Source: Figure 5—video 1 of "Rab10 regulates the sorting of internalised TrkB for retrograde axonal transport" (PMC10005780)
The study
The authors use primary mouse neurons to ask whether the small GTPase Rab10 has a role in the axonal trafficking of TrkB, the receptor for brain-derived neurotrophic factor (BDNF), and in BDNF signalling from axon to cell body.

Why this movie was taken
To compare the movement of Rab10-positive organelles in an axon without BDNF and after adding it. Cultured embryonic mouse hippocampal neurons were transfected with EGFP-Rab10, depleted of BDNF for 60 min (using an anti-BDNF blocking antibody), then given 50 ng/mL BDNF. One live axon segment is shown by confocal time-lapse; the colours code EGFP-Rab10 intensity and are not separate markers. Left is the retrograde direction (towards the cell body), right is anterograde (towards the axon tip). Segment length 65.45 µm; 1 frame/s; playback 45x. The file opens with title text, and a clock is printed in the frames; whether it restarts after BDNF addition is unsure.

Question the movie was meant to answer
Does the movement of Rab10-positive organelles along the axon differ before and after BDNF, and if so, how?

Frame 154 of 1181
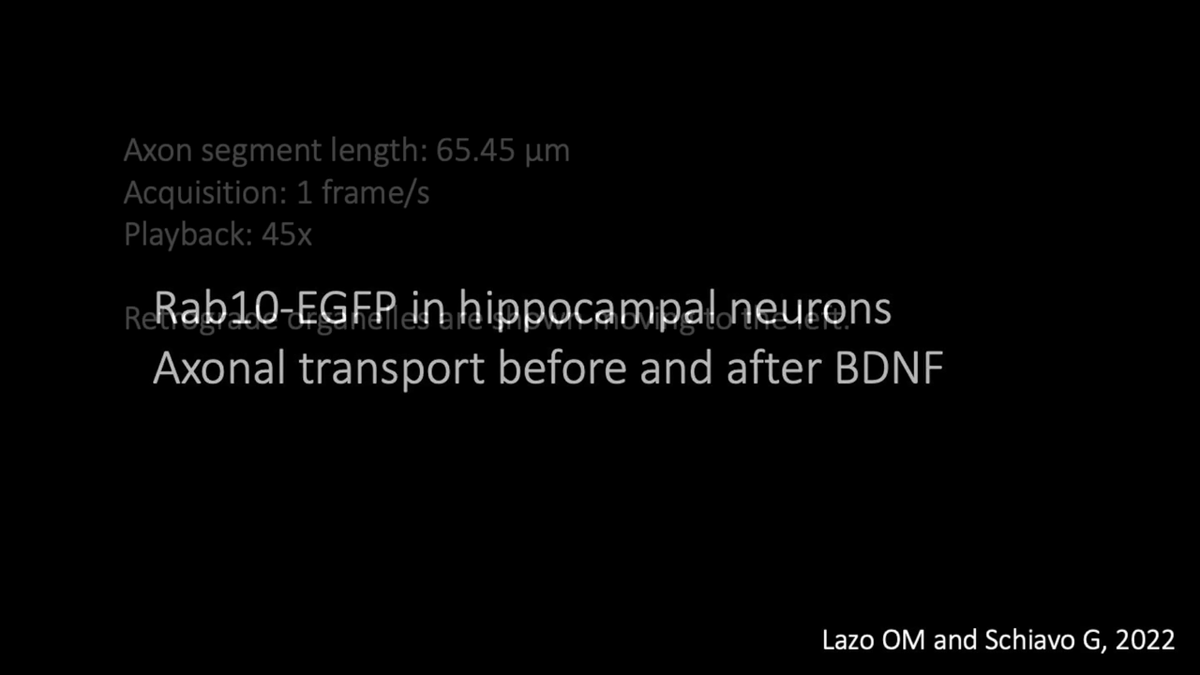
The hippocampal axon is a long supply line in which Rab10, a small GTPase, sits on the membrane of some vesicles and tubules and, when GTP-bound, recruits effectors that can link them to motors. In axons generally, microtubules point their plus ends toward the tip, so kinesins carry organelles outward and cytoplasmic dynein carries them back to the cell body. Other work places Rab10 on outgoing membrane-supply vesicles during axon growth, and also on endosomal recycling routes. BDNF binds TrkB at the axon surface; the activated receptor is internalised, and signalling endosomes carry it by dynein to the soma, where it alters transcription and growth. The experiment asks whether Rab10 organelles respond to that signal. If they join the TrkB route, BDNF might shift them toward the cell body; if they only supply the axon tip, outward traffic might persist or rise; no change would argue against regulation of their transport.

No axon is visible yet, only title text naming transport before and after BDNF, so the organelles' starting behaviour cannot be judged. By the protocol, the neuron should begin depleted of BDNF, with little ligand-driven TrkB signalling. EGFP-Rab10 will report the organelles' position and movement, but not their TrkB content.

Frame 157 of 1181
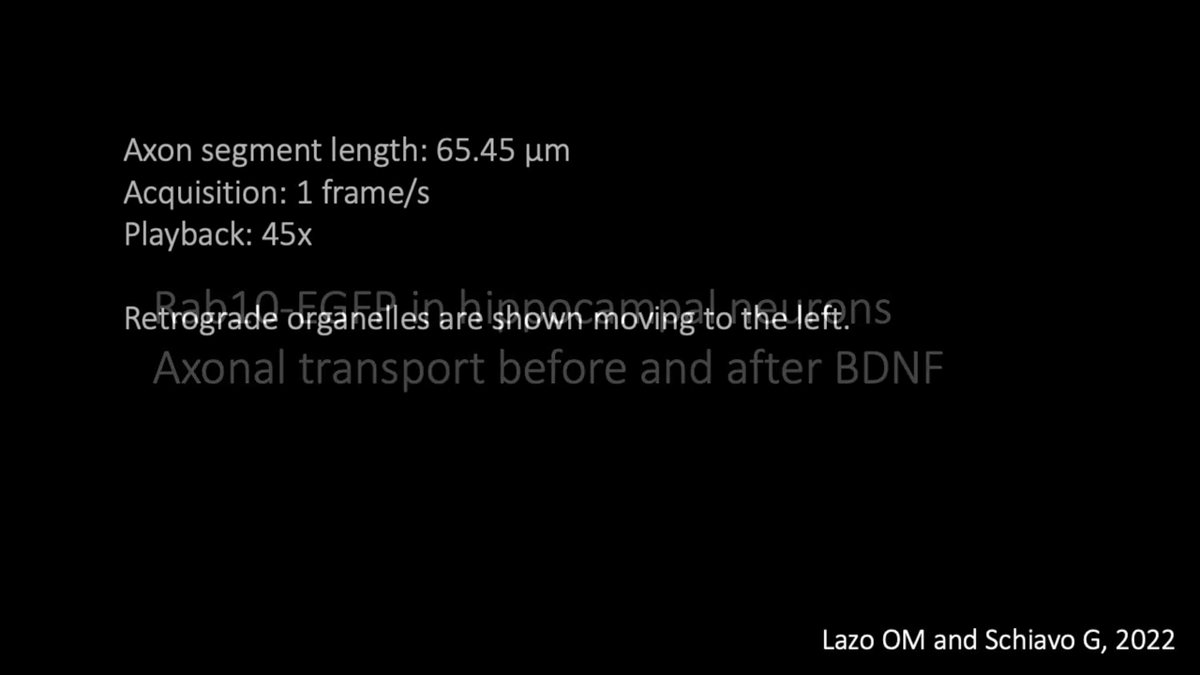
The axon is still out of view, so nothing can yet be said about how its Rab10 organelles behave; only the caption has changed, and it now fixes how their motion should be read. Leftward runs will be retrograde, so in an axon with uniformly plus-end-out microtubules they would most simply be dynein-driven, and rightward runs kinesin-driven.

In other axons, fast vesicle and endosome carriers travel at roughly 0.5–2 µm/s, so a Rab10 organelle moving without pause would cross this 65.45 µm stretch in about half a minute to two minutes. One image per second should therefore follow individual runs, pauses and reversals, though not single motor steps. An organelle that stays put much longer is probably tethered, or held by opposing motors in balance, and direction alone will not show which motors it carries.

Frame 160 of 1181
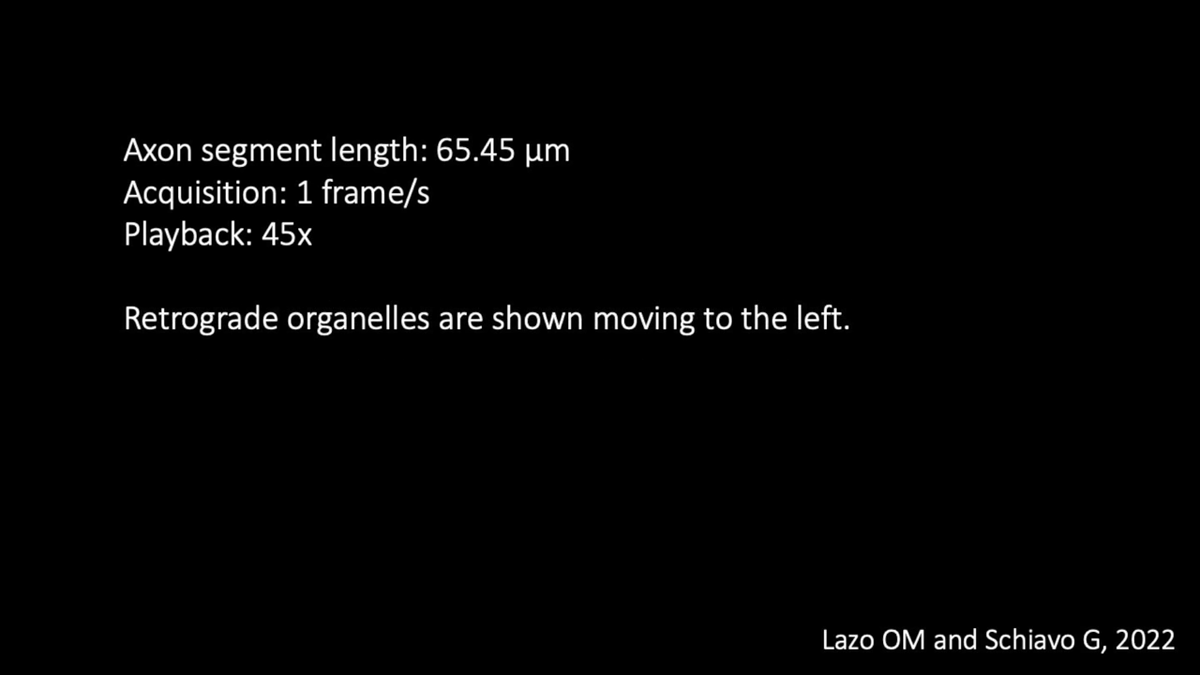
The axon and its Rab10 organelles are still out of view: only the title text has finished giving way to the recording details, so the movie gives no evidence yet about transport with or without BDNF.

When the axon appears, not all of its EGFP-Rab10 signal need be on organelles. Rab GTPases in general cycle between a membrane-bound, GTP-loaded form and a GDP-bound form that the chaperone GDI keeps soluble in the cytosol. Overexpressed EGFP-Rab10 will therefore probably give a diffuse glow along the axon as well as discrete spots, and only spots that keep their identity from one second to the next can be read as transported organelles. A later change in spot brightness could mean Rab10 being loaded onto or released from membranes, rather than a change in motor activity.

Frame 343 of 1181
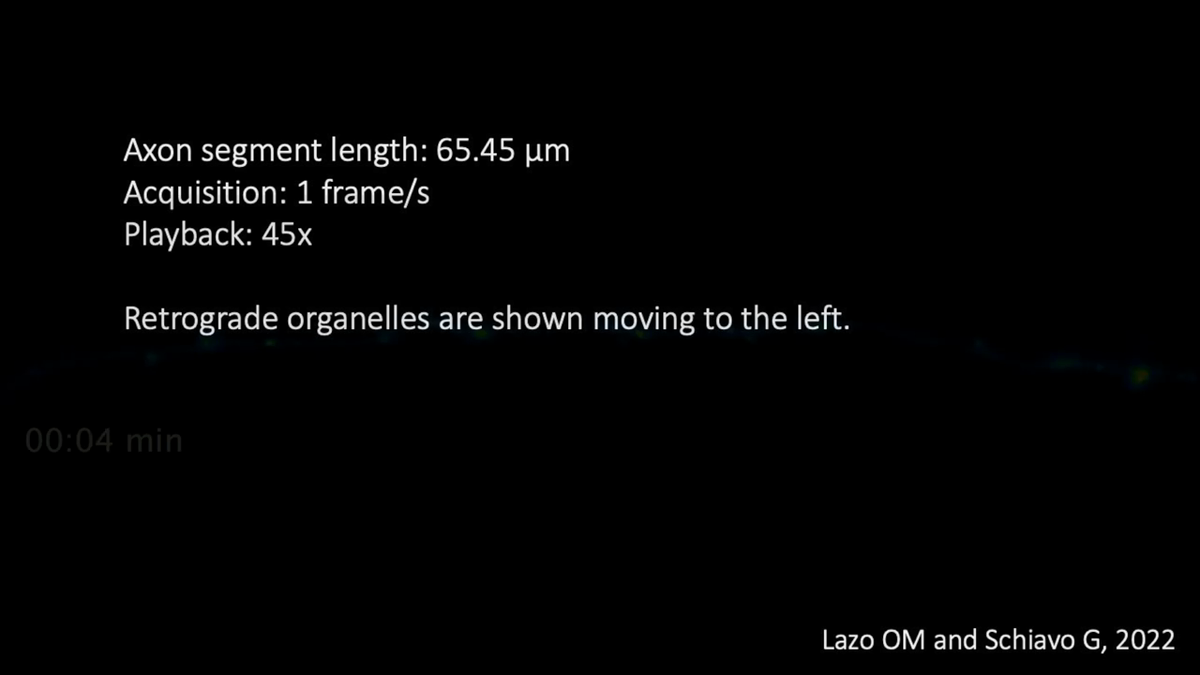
The axon already carries Rab10 on discrete membranes, probably at the start of the BDNF-depleted recording: several separate EGFP-Rab10 spots lie along a thin, much weaker continuous signal that traces the shaft. This first view fits the expected split between organelle-bound Rab10 and a dimmer pool that is cytosolic or spread over membranes too small to resolve. The strongest spot lies toward the axon tip; it could be one Rab10-rich endosome or several carriers clustered, perhaps at a varicosity.

If these cells are indeed still without BDNF, Rab10 does not need acute ligand to be present on axonal organelles, so any BDNF effect would have to act on their number, movement or direction. The clock reads 00:04, but this is the axon's first appearance, so no run can be followed yet. The picture is still fading in, so its low brightness says nothing about Rab10 level.

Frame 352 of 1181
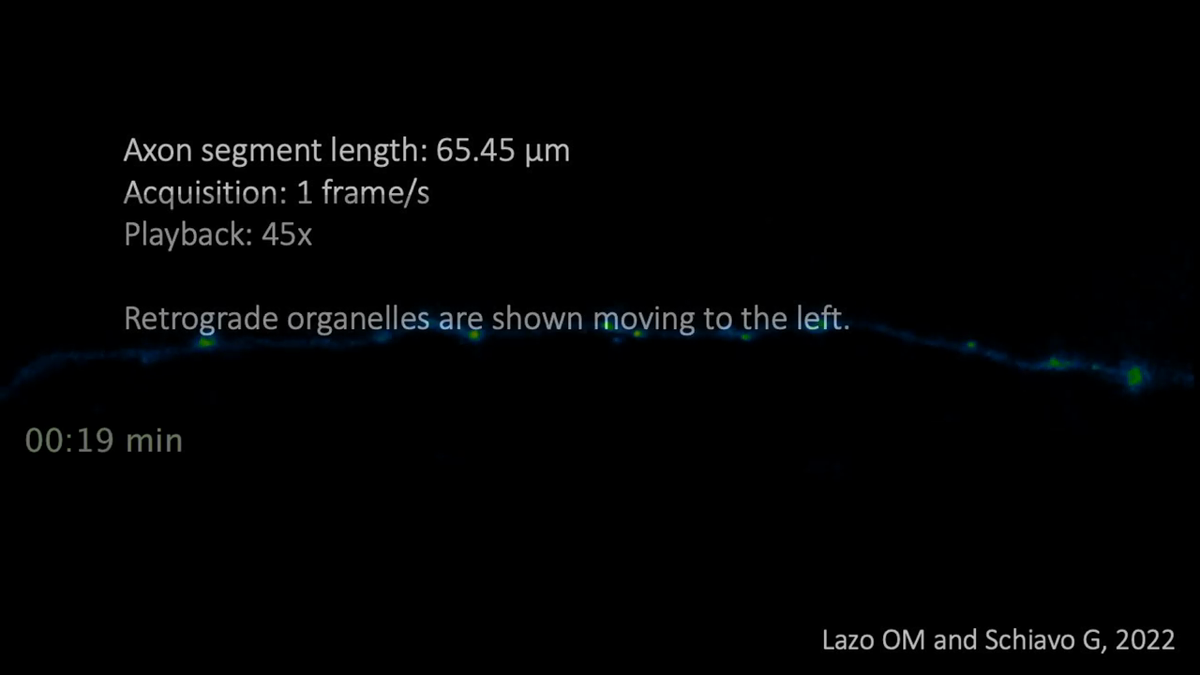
Most of the axon's Rab10 organelles are stationary over these 15 s. The large tip-side spot, the one near the cell-body end and one in mid-axon all hold their places, whereas a carrier running at 1 µm/s would have covered about a quarter of the segment. Probably they are tethered, for example at varicosities, or held by opposing motors in balance.

One small organelle near the cell-body end seems to make a short anterograde step of roughly 1.3 µm in about 3 s, consistent with a brief kinesin-driven move. It then can no longer be followed: it may have moved on, left focus or joined a neighbouring membrane. A dim spot closer to the soma also loses distinctness even as the picture fades in, so it may have left focus or shed Rab10.

If this is the BDNF-depleted phase, the starting state is mostly paused organelles with little net transport. The caption still hides part of mid-axon, so short runs there could be missed.

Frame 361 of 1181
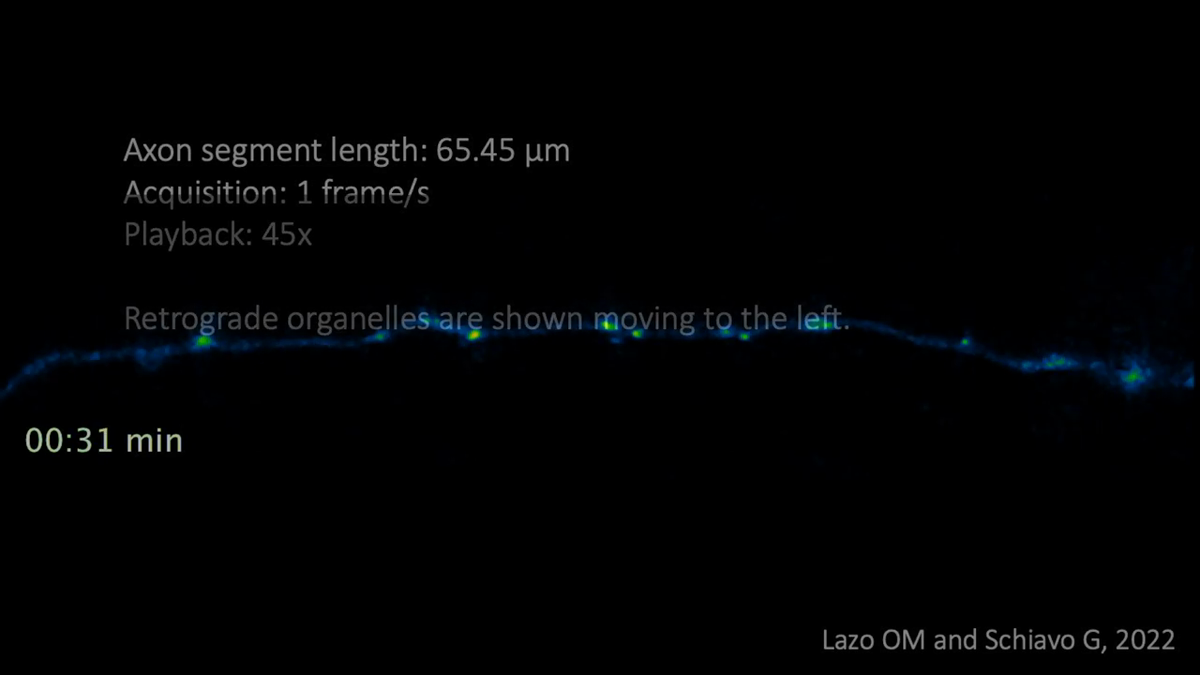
The axon's Rab10 organelles still make no clear long run, but the tip-side membranes are being rearranged. The spot near the cell-body end and the mid-axon group keep their positions through 00:31, extending their pause to nearly half a minute and favouring tethering or balanced motors over a brief stop between runs.

The large tip-side spot fades by 00:25 to a broad haze, even as the picture brightens, and a smaller focus is back in the same place by 00:31. This fits a varicosity with a diffuse Rab10 pool, in which a bright organelle left or moved out of focus and it or another then took its place. Rab10 release from the membrane is also possible. Just somaward, a compact spot spreads into a weaker, grainy stretch, perhaps a cluster dispersing or a tubule extending. No carrier can be traced leaving either site, so neither change shows a transport direction.

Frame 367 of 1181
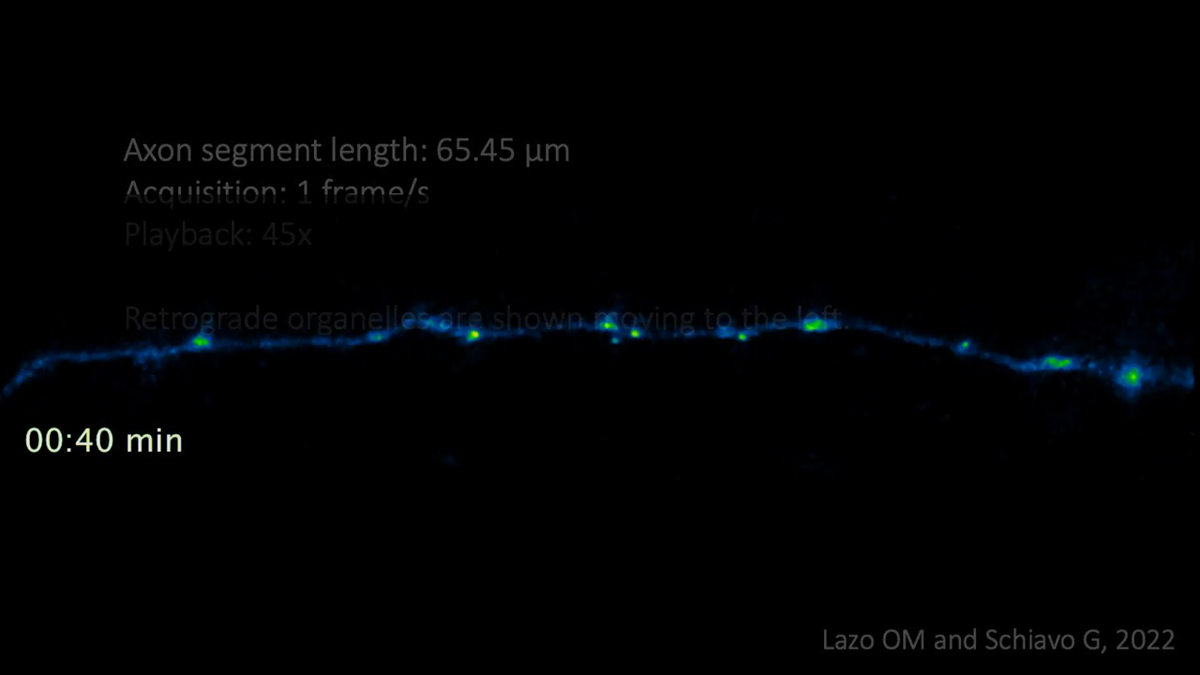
The axon keeps most of its Rab10 organelles parked, with no sustained run in either direction. The spot near the cell-body end and the separate mid-axon spots still hold their places at 00:40, a pause of over half a minute. Such persistence makes local anchoring or motors in balance more likely, though the frames cannot separate the two.

The tip-side stretch that had looked weak and grainy is again a compact, elongated Rab10 patch, and the focus beyond it also strengthens. That weakens my earlier suggestion of a dispersing cluster: membranes probably stay in a varicosity and shift within it or through focus, or regain Rab10. At 00:37 a small spot sits between these two sites, about 2 µm from each, but is absent at 00:34 and 00:40. It could be a carrier shuttling between them, since at 1 µm/s it would cross the gap in about 4 s, but one sighting gives no direction.

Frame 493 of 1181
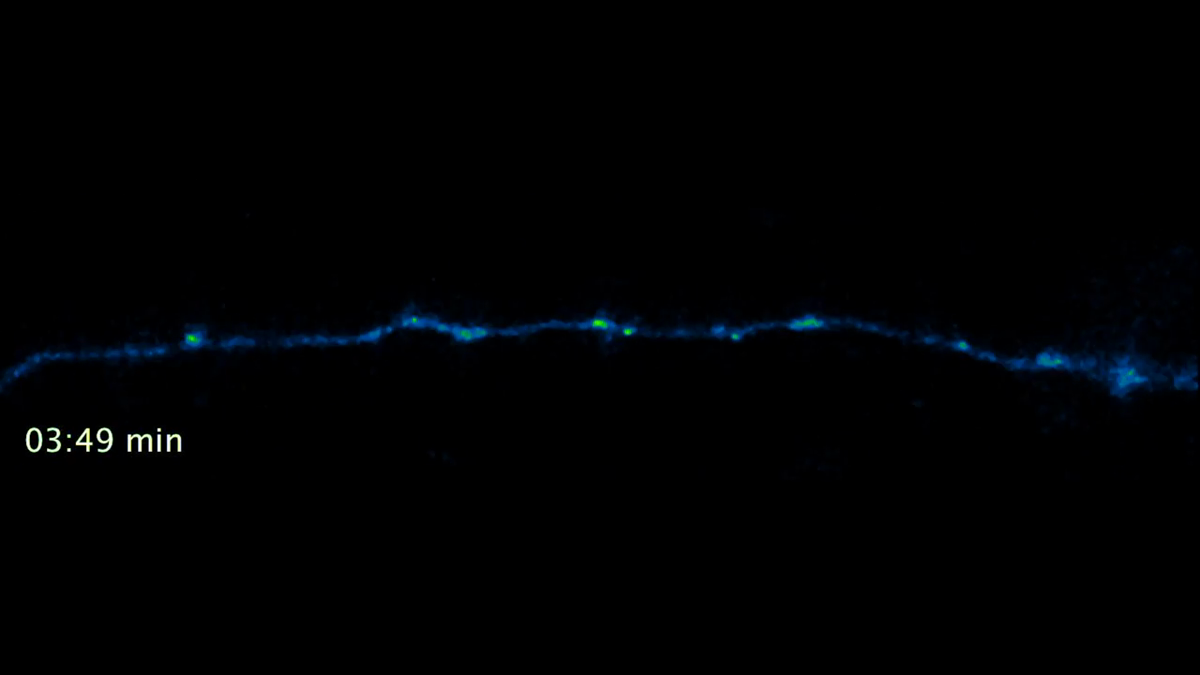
The axon holds most of its bright Rab10 in resident sites, but a smaller, dimmer population is on the move, and it runs toward the cell body. The clearest carrier sets out near the tip-side process at about 01:15, passes the mid-axon pair and the bend, and is lost about 36 µm closer to the soma at about 02:27. Its average of roughly 0.5 µm/s, with faster stretches near 1 µm/s in mid-axon, suits a dynein-driven carrier that slows or pauses; BDNF endosomes elsewhere average about 0.35 µm/s [PMC5290618]. Fainter somaward tracks cover about 14 µm at 00:54–01:12 and about 13 µm at 03:24–03:42. No comparable outward run is found. If this is the BDNF-depleted phase, Rab10 carriers in this axon move mainly retrogradely without acute ligand.

The spot near the cell-body end, the mid-axon pair and the tip-side sites keep their spacing; their shared somaward shift of about 0.4 µm is axon or stage drift. The outermost tip-side focus flares near 03:10, then is hazy by 03:49, which local membrane rearrangement, focus or Rab10 exchange could explain. The small spot between the tip-side sites stays at one place throughout, so it is a resident membrane, not a shuttling carrier.

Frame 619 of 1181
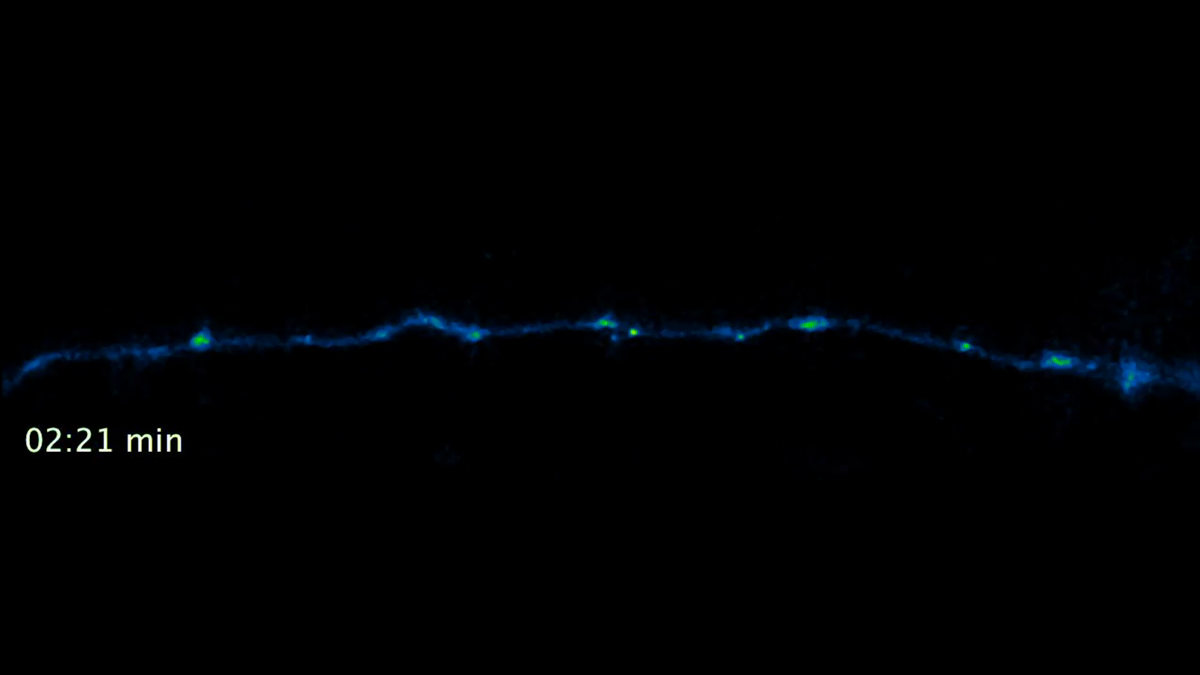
The axon keeps its larger Rab10 stores parked while smaller amounts of Rab10 still travel toward the soma. From about 04:30 to 04:45 a dim carrier covers roughly 7 µm somaward from the small membrane beside the tip-side process, at about 0.5 µm/s. In the bend, from about 04:36 to 04:57, Rab10 shifts some 2.6 µm somaward, appearing at positions in between, so a slow membrane movement or tubule extension fits better than one site dimming as another brightens. Neither has an outward counterpart.

The axon also extends a side process about 3 µm long by 04:51, probably a filopodium, faintly filled with EGFP-Rab10.

After 04:57 the clock drops to 00:24 and the same minutes are shown again: the same sites brighten and fade at the same clock times, and the same carrier starts somaward at about 01:15 and has passed mid-axon by about 02:10. This is a replay, not a second recording and not yet a BDNF phase. The process is absent at 00:48 only because the film has gone back to before it grew, and the outermost site's haze at 02:21 is an event already seen, not a further cycle.

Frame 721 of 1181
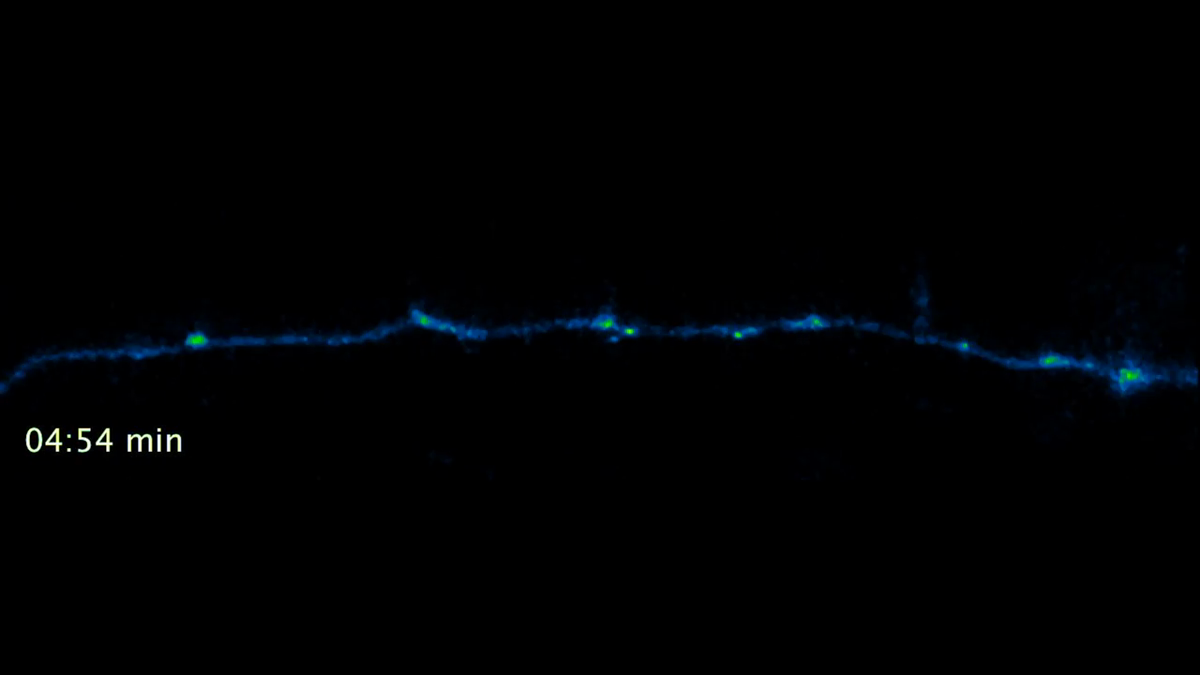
The axon shows the second half of the same depleted minutes again, so its parked Rab10 stores and its somaward traffic repeat rather than recur. The long-distance carrier finishes its retrograde run by about 02:27. A fainter one covers about 13 µm somaward at about 03:24–03:42, and another leaves the membrane beside the side process at about 04:30 and travels some 7 µm. Speeds of about 0.5–0.7 µm/s fit dynein-driven carriers with pauses. No outward run of similar length is evident, so baseline transport here is biased toward the cell body.

The bend makes the slower retrograde shift: Rab10 at its tipward end at 04:30 lies about 2.6–3 µm closer to the soma by 04:54, having passed through the positions between. A moving membrane is the simplest reading, although a tubule extending along the bend is possible.

The outermost site brightens sharply at about 03:12 and is hazy by 03:36. The side process grows from a stub at 04:03 to nearly 4 µm by 04:54, a rate compatible with actin-driven filopodial growth. Both are the events of the first showing, so each counts once, and neither involves added ligand as far as the film shows.

